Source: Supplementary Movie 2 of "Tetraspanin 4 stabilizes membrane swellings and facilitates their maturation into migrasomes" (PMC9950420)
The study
Migrasomes are organelles that form by local swelling of retraction fibers, the thin membrane cylinders left behind as a cell migrates. The authors use live-cell imaging, and a biomimetic system of membrane tubes pulled from vesicles, to ask how migrasomes form and what the membrane protein tetraspanin 4 (TSPAN4) does in the process.

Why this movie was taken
It shows wild-type normal rat kidney (NRK) cells, with only their own TSPAN4, for comparison with NRK cells overexpressing TSPAN4-GFP (a separate movie). Cells were seeded on fibronectin-coated glass and stained with the membrane dye FM4-64 (red, the only channel); TSPAN4 itself is not visible here. Single-panel confocal time-lapse, one frame every 5 min, 55 frames, with the printed clock running from 0 to 270 min. Scale bar 5 µm.

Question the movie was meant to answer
In NRK cells with normal TSPAN4 levels, do swellings appear on the retraction fibers as the cell migrates, where and when, and what becomes of each one over time?

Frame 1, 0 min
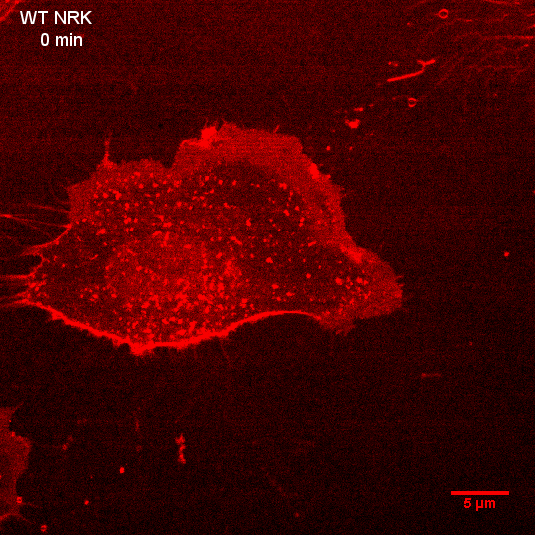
This normal rat kidney cell crawls by extending thin, actin-driven lamellae over fibronectin while its rear detaches. Where integrin adhesions hold on as the cell body leaves, plasma membrane is drawn into retraction fibers. In other work, such fibers swell locally into migrasomes, roughly 0.5 to 3 µm across, at sites enriched in tetraspanins and cholesterol [PMC11473597], which are thought to help stabilise the bulge against membrane tension. This movie asks whether the cell's own TSPAN4 level is enough for swellings to form and persist. FM4-64 reports membrane only, so it cannot show where TSPAN4 gathers.

The cell is already spread and asymmetric. Broad, flat lamellae with short spikes occupy one side and a blunt lobe at one end, while several thin fibers run from tapered points at the opposite end, which is therefore probably the rear. A smooth, concave margin beside the lobe suggests contractile tension between adhesions. The many internal puncta are most likely endosomes that have taken up dye, so they should not be counted as migrasomes.

The rear fibers show no clear ring-like swelling yet, but a bright, elongated knot of membrane marks the place where two of them meet. Small rings and fragments already lie off the cell, some near fibers from a neighbour; these may be older migrasomes or debris, and they predate whatever this cell leaves behind.

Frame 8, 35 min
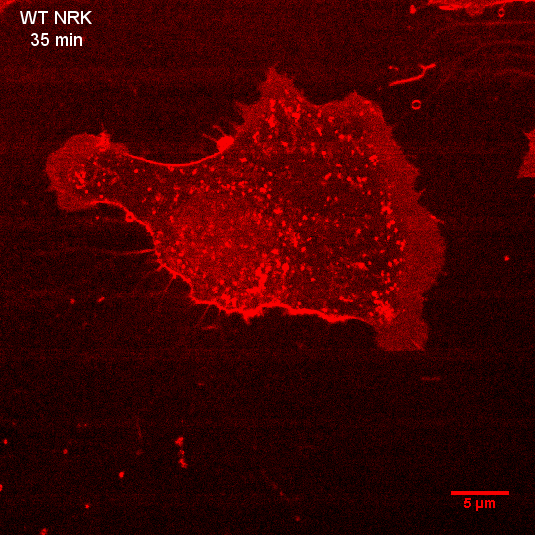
The cell is polarising away from the fibered end, which supports the earlier guess that this is the rear. Broad lamellae, probably pushed by branched actin, advance opposite it, while the anchored rear first sharpens into a point by 20 min and then gives way. As its margin withdraws, membrane stays tethered as retraction fibers, though most of the early ones are faint or gone by 35 min. From about 20 min, a second lamella spreads beside the rear and fills with probable endosomes, so the cell is now pulled in two directions.

The rear fibers carry a first, short-lived migrasome candidate. A hollow ring sits on a fiber near an earlier membrane knot from 10 to 25 min. By 30 min it lies about 5 µm nearer the cell, at a kink in a taut fiber that continues on both sides of it, so the fiber has probably slipped its anchor and carried the swelling along. It is gone by 35 min; reeling into the cell or release are both possible. A second small ring rides on the concave rear margin from 5 min and moves inward with it, so it belongs to the cell edge rather than to a fiber. Two tiny spots remain on ground the cell has vacated, but neither is clearly a swelling. An older ring near the neighbour's fibers persists throughout.

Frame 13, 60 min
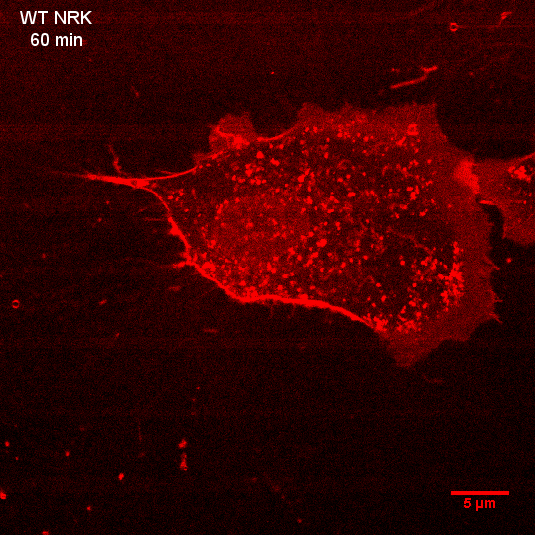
The tug-of-war is resolving in favour of the broad front. The competing lobe shrinks, becomes pointed by 55 min and collapses into a narrow tail by 60 min, probably as its adhesions yield to actomyosin contraction. The front advances about 4 µm overall, filling a notch that opened at 45 min, and meets an approaching neighbour by 60 min; the bright patch there is probably overlapping or ruffled membrane.

Far behind the cell, a swelling now grows in place. A fixed spot appears by 40 min on ground where early rear fibers ran, opens into a small ring by 50 and reaches about 0.8 µm by 60. No fiber is traceable there any longer, but growth from a stationary spot argues against a vesicle drifting in, making this a good migrasome candidate, at least 40 min after its fiber formed.

The withdrawn upper margin leaves fine fibers by 45 min that mostly fade by 60, without clear swellings. The ring on the rear margin is lost by 50 min without being left on a fiber, which weakens it as a migrasome candidate. Another ring appears as the upper neighbour withdraws, plausibly a migrasome from that cell. Meanwhile the lamella reaches the older ring at 50 min, and by 60 it lies about 2 µm farther inward, perhaps carried by retrograde flow, but uptake is unproven.

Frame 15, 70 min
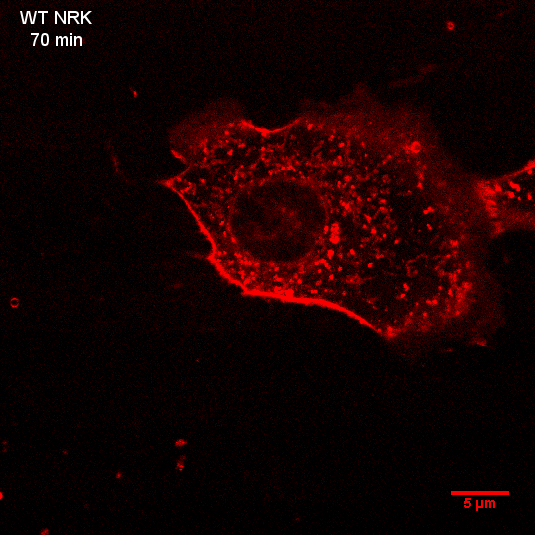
The trailing tail is now collapsing into the body: its point draws in about 6 µm in 10 min, while the bright, concave rear margin follows by about 2 µm, as expected if actomyosin contraction outpaces weakening adhesions. Alongside it, however, a lamella spreads rearward from 65 min, so the upper lobe has regrown and my claim that the tug-of-war was resolving was premature. The front gains little.

The tail leaves a curved fiber fragment on the vacated glass, with no clear swelling. By 70 min the focus has risen, bringing the nuclear outline into view, so fading fibers and lamellae need not mean loss. One fragment beyond the rear looks like a compact spot, a weak migrasome candidate.

The distal ring born from a fixed spot keeps swelling, from about 0.8 to 0.9 µm, although the higher focus may add to this. The rings remain sharp while the fibers blur, consistent with vesicles standing above the glass. The one over the front lamella moves steadily inward, another 1.6 µm, which supports its being carried by the cell, but not whether it is inside.

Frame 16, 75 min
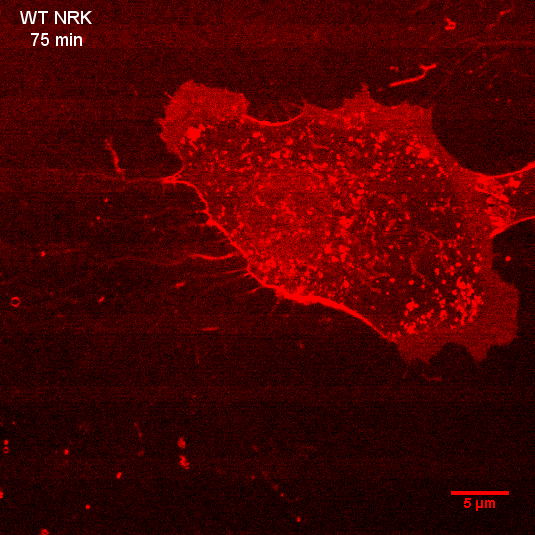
The rear is still peeling off the glass while its membrane stays tethered: the concave margin withdraws about 2 to 3 µm beside the nucleus, and short retraction fibers now fan from it, some probably newly drawn out. The focal plane has dropped back to the glass, so part of the apparent shift, and most of the fibers' reappearance, reflects focus. The tail tip hardly moves, and a thin fiber links it to the curved piece I called a fragment, so that piece is still tethered, probably slowing the tail's collapse.

The two lobes remain spread at opposite ends, and the front one gains about 1 µm, so the cell is stretching between them rather than choosing a direction.

The newly visible fibers near the cell carry no clear ring-like swelling. Far behind them, the distal ring holds its place at about 0.9 to 1.0 µm even in this lower focal plane, so its growth since 50 min is not just a focus effect. Small spots and short pieces dot the vacated ground, but several were faintly visible at 70 min and few sit on a traceable fiber, so they remain weak candidates. The ring over the front lamella is no longer resolved, consistent with it lying above the ventral membrane, though loss is possible.

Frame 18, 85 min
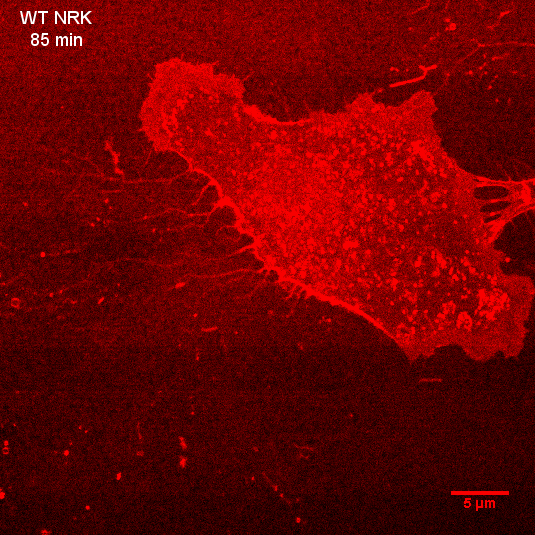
The rear keeps peeling while its anchors hold, so the cell now clearly draws plasma membrane into longer retraction fibers. The tail point is absorbed into the margin by 80 min, about 2 µm inward, yet the curved piece beyond it stays put and the fiber joining them lengthens from roughly 3.5 to 6 µm. Other fibers branch from thickened, triangular roots, probably where contraction pulls against several adhesions. The whole image also brightens and focus sits nearer the glass, so newly visible outer fibers may be older.

Both lobes still advance, the upper by about 2 µm and the front by about 1 µm, stretching the cell further. At the neighbour, gaps open by 80 min and widen, leaving parallel membrane strands across a contact that is probably being pulled apart.

The fibers nearest the cell bear no clear ring-like swelling, as expected if swelling lags behind fiber formation. The distal ring persists in place at about 0.95 µm. Near it, two compact spots lie on a faint, traceable fiber, one of them clearer by 85 min, making them possible early swellings. Other fixed spots on the vacated ground have not visibly grown.

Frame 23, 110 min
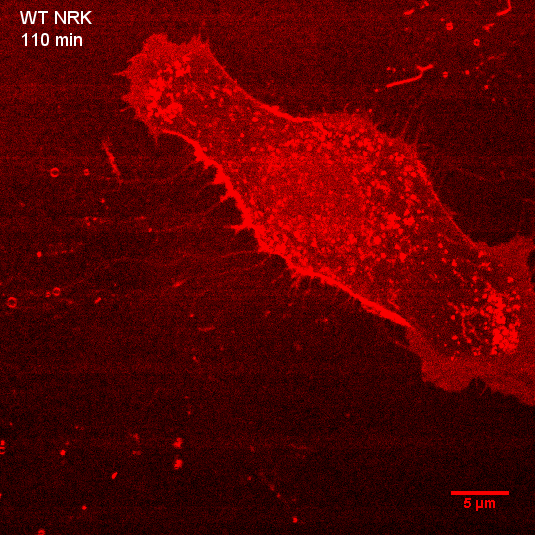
The cell's retraction fibers now carry several convincing migrasome candidates. On a rear fiber, roughly 12 µm from the margin, a spot at 90 min opens into a ring by 95; it persists, reaching about 0.9 µm, and a smaller swelling joins it along the same line from 105. Farther back, one of the two spots on the distal fiber opens into a ring by 90 and reaches about 0.8 µm, while the spot beside it becomes a tiny swelling with a barely resolved lumen. The older ring beyond them holds at about 1 µm. All four main rings arose well after the cell left their ground: the upper pair's was under the competing lobe until about 55 min, the lower pair's lay at or beyond the rear edge from the start. The delay therefore varies, from about 35 min to over an hour. Endogenous TSPAN4 may help stabilise the swellings, but FM4-64 cannot show that. Focus could exaggerate growth, although the first upper ring appears while fibers are sharp. Rings also emerge among the upper neighbour's remnants.

Meanwhile the neighbour contact parts, its strands thinning and mostly vanishing by 110 min. The front spreads several micrometres, whereas the upper lobe narrows after 100 and the adjoining corner collapses after 105, leaving short fibers. The front now seems to be winning.

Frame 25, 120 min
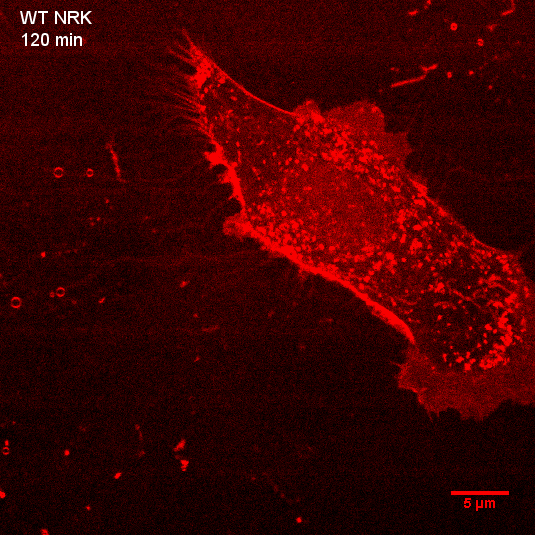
The upper lobe has now lost the contest: its leading edge pulls back about 6 µm, mostly after 115 min, and the broad lamella collapses into a narrow tail. Membrane stays tethered where adhesions hold, so a dense fan of fresh retraction fibers, up to about 4 µm long, marks the ground it has just left. Rho-driven actomyosin contraction probably powers this, and a small rounded bulge on the rear margin could be a pressure-driven bleb. Meanwhile the front widens by 1 to 2 µm, and a new lamella spreads along the flank beyond the nucleus, so protrusion is shifting away from the rear.

The new fibers carry no clear swelling, which fits the suggested delay between fiber formation and migrasome growth. The earlier candidates all persist in place, and the smaller ring beside the first now has a resolved lumen, at about 0.6 to 0.7 µm, suggesting modest growth. Their connecting fibers have faded, so continued attachment cannot be judged.

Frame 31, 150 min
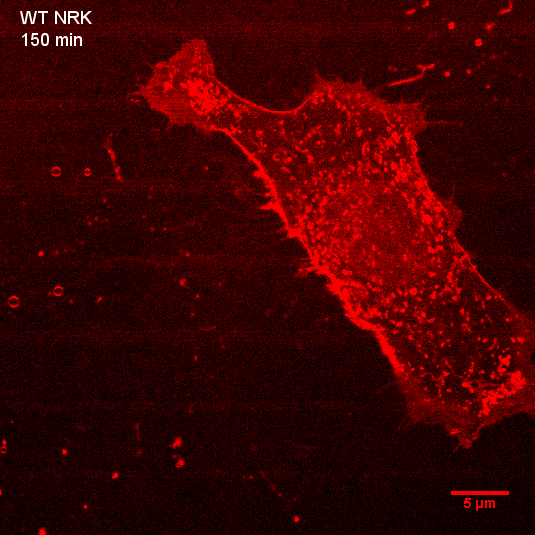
The upper lobe was not lost for good, so my last note called the contest too early. It recoils further until about 130 min, then spreads again from 135, by roughly 7 µm, filling with probable endosomes and covering much of its fresh fiber fan. Those fibers therefore cannot be followed to test the delay before swelling. Meanwhile, the nucleus moves about 5 µm toward the front, whose lamella narrows to a spiked rim, and the flank lamella expands before slipping back slightly by 150. The cell again protrudes at several edges, probably through shifting Rac and Rho activity.

The rear bulge flattens and widens until 130, then collapses by 140; that lifetime suits a small lamella better than my proposed bleb. Its retreat lets the margin straighten and leaves new short fibers without clear swellings.

The four distal rings persist in place at about 0.75 to 1.1 µm; the inner lower one gains slightly and the others hold. The outermost lower ring has now lasted about 100 min. The tiny swelling beside the inner lower ring does not follow: its faint lumen is gone by 150 min, leaving a dimmer spot, although its neighbour is sharp. It may be an unstable early swelling shrinking back, as known from other work [PMC7617726], though its size is near the resolution limit. A few isolated spots on newly vacated ground remain weak candidates.

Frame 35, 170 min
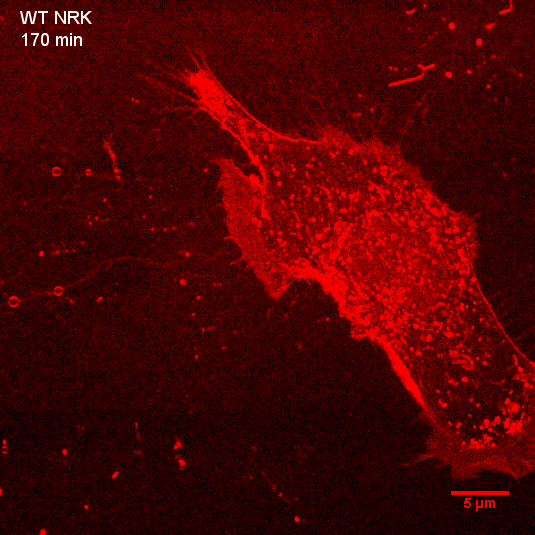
The upper lobe is failing again as protrusion moves to the cell's side. After 155 min the lobe narrows, and by 170 it is a pointed tail with a fan of fresh retraction fibers up to about 4 to 5 µm long. A thin, endosome-poor lamella emerges beside it on the contracted rear margin at 160 and spreads to about 12 µm long, over ground that held short fibers. Local Rac-driven actin assembly probably powers it, perhaps freed by competition with the failing lobe. The flank beyond the nucleus retracts about 5 µm, mostly by 155, leaving fine fibers and a few spots but no clear ring. The front gains roughly 3 µm.

A long, curving fiber is again traceable from near the new lamella to two of the distal rings, so its earlier fading was not loss, and these migrasome candidates probably remain tethered. All four rings persist without resolved growth. Aligned spots nearer the cell could be beaded or fragmented fibers.

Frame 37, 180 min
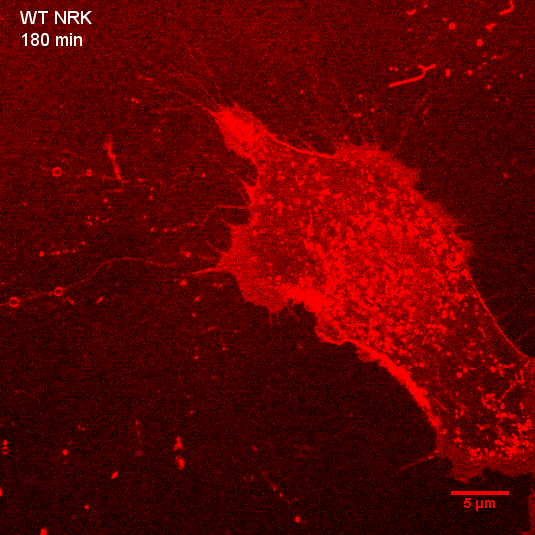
The cell is reeling in its failed upper lobe while the plasma membrane stays anchored behind it. The tail tip withdraws about 4 µm, mostly after 175 min, and thickens into a blunt knob, as expected when actomyosin contraction overcomes weakened adhesions. Its fiber fan now reaches roughly 6 to 7 µm, without clear ring-like swellings.

The side lamella stops spreading uniformly: its upper part pulls back about 2 µm, leaving tapered roots and fibers, while its lower part advances by a similar amount and the rear margin below it also bulges outward. Adhesion and Rac activity are probably redistributing locally. The upper margin and flank slip back 1 to 2 µm.

One kinked fiber now runs from the margin to the aligned spots, favouring a beaded fiber over loose fragments, although brighter membrane signal helps reveal it. The long fiber carrying two distal rings is also clearer. All four rings persist in place without resolved growth, now for over an hour since the 110 min note.

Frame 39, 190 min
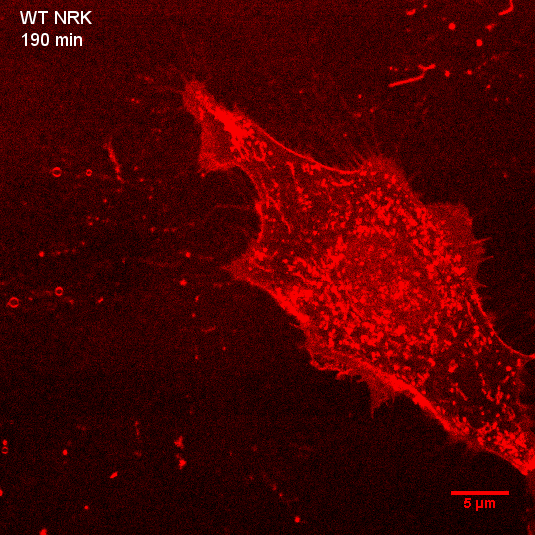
The cell has reversed direction again: the upper lobe I called failed re-extends by about 3 µm, starting by 185 min and adding a triangular side lamella by 190, with endosome-like puncta crowding behind its tip. Protrusion also restarts along the flank beyond the nucleus, where a spiked, endosome-poor lamella spreads 2 to 3 µm, mostly after 185, and in small ruffles on the rear margin. Meanwhile, the side lamella collapses into a point beside a smooth concave arc, and the front corner pulls in about 3 µm, mostly after 185. This exchange suggests shifting Rac activity and adhesion, with edges competing for limited actin or membrane tension, rather than a settled front.

The distal rings hold their positions without resolved growth or rupture. Their long fiber, still traceable at 185, breaks up and fades by 190. The whole cell also dims, so weaker membrane signal or a focus shift could explain this; fiber breakage is unproven. The newest retraction fibers still show no clear swelling.

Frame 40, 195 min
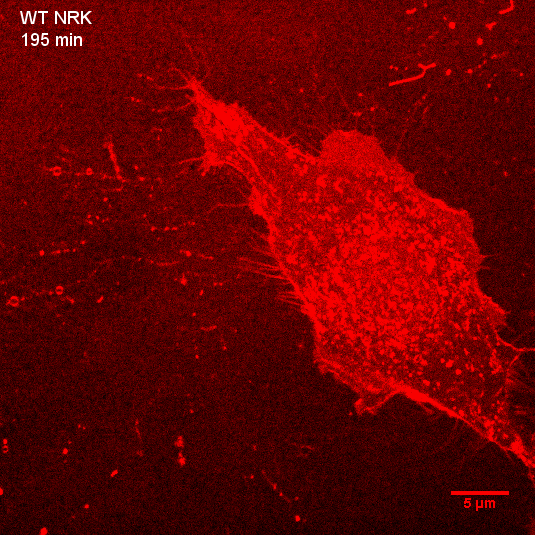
The rear is peeling again: the pointed lower corner of the side lamella snaps in by about 5 µm, probably as its adhesions yield to actomyosin tension. Membrane stays tethered in parallel retraction fibers 2 to 4 µm long, and the scalloped rear straightens. The upper lobe's side lamella also shrinks toward a narrow tail bearing several fibers, so its re-extension was brief. Meanwhile, a rounded, endosome-poor lamella pushes out about 3 µm from the upper margin, probably by local Rac-driven actin assembly, while the front corner slims and leaves short fibers.

The distal rings are again joined by beaded fibers, one line through each pair, so the fading at 190 was not breakage. The image has brightened and focus is probably nearer the glass, which explains their return. The four migrasome candidates therefore probably remain tethered, without resolved growth or rupture. The fresh rear fibers carry no clear swelling, making them a new test of the suggested delay.

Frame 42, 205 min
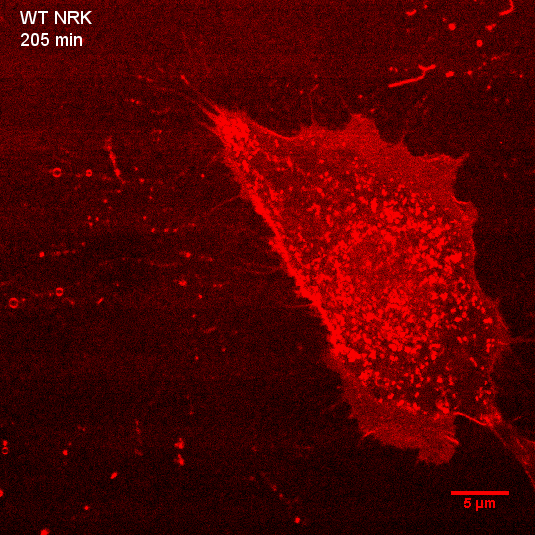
The cell is giving up both ends of its long axis and protruding from its sides, so my "front" corner is now becoming a tail. That corner thins to a strand as endosome-like puncta largely clear from it. At the opposite end, the upper lobe withdraws about 3 to 4 µm into a tapered tail, drawing out or exposing retraction fibers up to roughly 5 µm long. Meanwhile, endosome-poor lamellae spread about 4 µm from both the upper margin and the lower edge, which had been concave. Rac-driven actin assembly probably powers them, while actomyosin contraction pulls in the ends.

The four distal rings persist without resolved growth or rupture. The rear margin's parallel fibers mostly fade by 205 without swelling, but the nuclear outline's return suggests a higher focus, so loss is unproven and the delay test is inconclusive. One spot among the upper neighbour's remnants now shows a lumen, making it a stronger migrasome candidate, although focus alone could reveal that.

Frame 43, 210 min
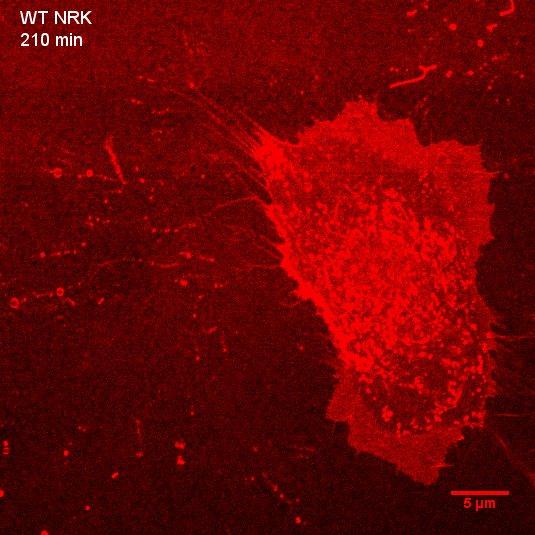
The cell has let go at both ends of its long axis, completing the turn to sideways protrusion. The upper tail recoils about 4 to 5 µm in 5 min into a compact, bright knob, consistent with adhesion failure under actomyosin tension. Its plasma membrane stays anchored in taut, parallel retraction fibers now roughly 8 µm long. The former front strand also comes away from the body, leaving faint membrane traces on the glass. Meanwhile, the endosome-poor upper lamella widens by 1.5 to 3 µm, partly filling its notches, and the lower one by about 2 µm, probably through Rac-driven actin assembly.

The lengthening tail fibers carry one compact spot near their outer end, where a bright streak lay before; without a lumen it is only a weak migrasome candidate. The four distal rings persist without resolved growth. Long beaded fibers reappear as the image brightens and focus probably nears the glass, so much of the fading at 205 was not loss. The upper neighbour's candidate no longer shows a clear lumen, so its strengthening was premature.

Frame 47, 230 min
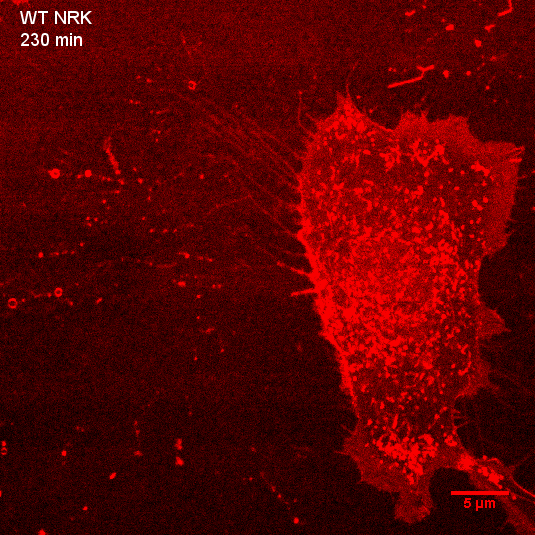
A new migrasome candidate has probably matured on the cell's own retraction fibers. The spot near the outer end of the old tail's fibers, which I called weak, stays in place, begins to open at about 225 min and by 230 is a clear ring about 0.8 µm wide. The tail tip stood at this spot until about 195, so the delay before swelling is roughly 30 min. A focus change could have helped reveal the lumen. The cell has moved about 4 µm farther away, absorbing the tail knob by 215 and stretching the fan to about 12 µm, though its outer parts are faint.

The lower pair stays hollow, but both upper candidates change. The inner one has lost its lumen by about 220, and the outermost goes from hollow at 220 to nearly filled at 225, with both brightening by 230. A different optical section is unlikely to be the whole cause, because the lower pair is hollow in the same frames. Leakage that admits dye to internal membranes, or inward collapse, could explain it; neither is proven.

The upper lamella peaks near 220, then retracts to a fibered point, while its side lobe spreads about 2 µm. A neighbour's process arrives by 220, and by 230 an endosome-filled strand, of uncertain ownership, bridges the two cells.

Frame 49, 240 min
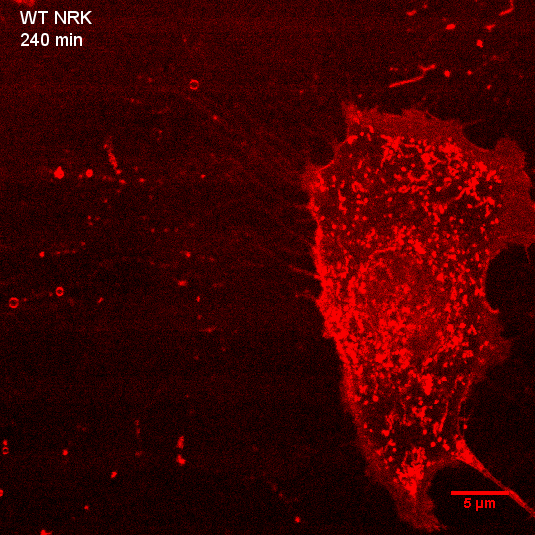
The cell's retraction fibers keep maturing after it moves on. The migrasome candidate on the old tail's fibers now has a clear lumen and measures about 0.95 µm, up from 0.8. The fan fades as the nuclear outline returns, so a higher focus may add to this, but the outer lower ring widens much less over the same frames, so most of the growth is probably real. About 3 µm nearer the cell, a compact spot appears on this fiber fan by 235 min and stays put; without a lumen it remains a weak candidate.

The lower distal pair stays ring-like. Both upper candidates remain filled and keep brightening, the outermost most strongly; it also becomes irregular and shifts about 0.3 µm. FM4-64 lights up membranes it can reach, so a leaky or ruptured wall that lets dye onto internal vesicles would fit, as would a collapsed, folded membrane. The movie does not separate them.

The cell's rear shoulder collapses into a concave arc while the opposite side lobe advances, probably by actomyosin contraction and Rac-driven protrusion. The bridging strand thins to a straight, nearly endosome-free tether as the neighbour's process withdraws, consistent with stretching between separating cells.

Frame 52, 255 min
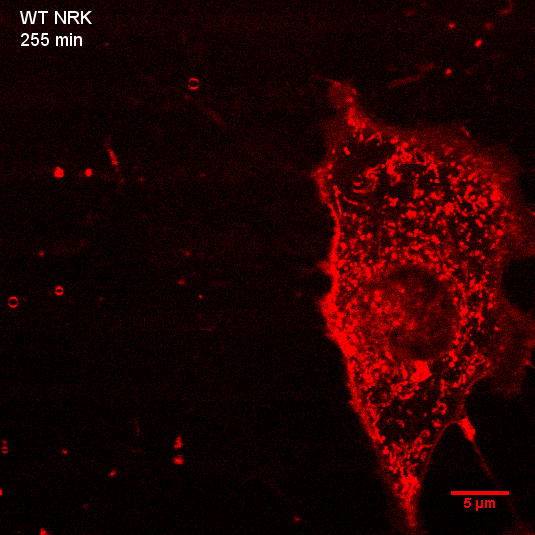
The cell keeps moving away from its old fibers, and its migrasome candidates outlast the change in shape. A thin lamella spreads about 2 to 3 µm from the flank beyond the nucleus, mostly by 250 min, probably through Rac-driven actin assembly, while the rear margin withdraws 1 to 1.5 µm. The lower lobe narrows into an endosome-packed tail, and the upper corner draws out about 2 µm into a thin process that endosomes enter by 255.

The ring on the old tail's fibers keeps swelling, to about 1.1 µm, while the lower distal pair stays ring-like in place and gains little, so focus is not the main cause. Both upper candidates stay filled and neither disperses nor drifts. Each now gives roughly twice the membrane signal it had as a hollow ring, whereas the lower pair has barely brightened under similar background. That points to a lasting internal change in the upper pair; dye reaching internal membranes and collapse both remain possible.

The nuclear outline is sharp at 255, so a higher focus probably explains the faded fibers. The weak spot nearer the cell also blurs away while the rings stay crisp, suggesting it lies close to the glass. The intercellular tether fades along its length by 255; breakage is unproven.

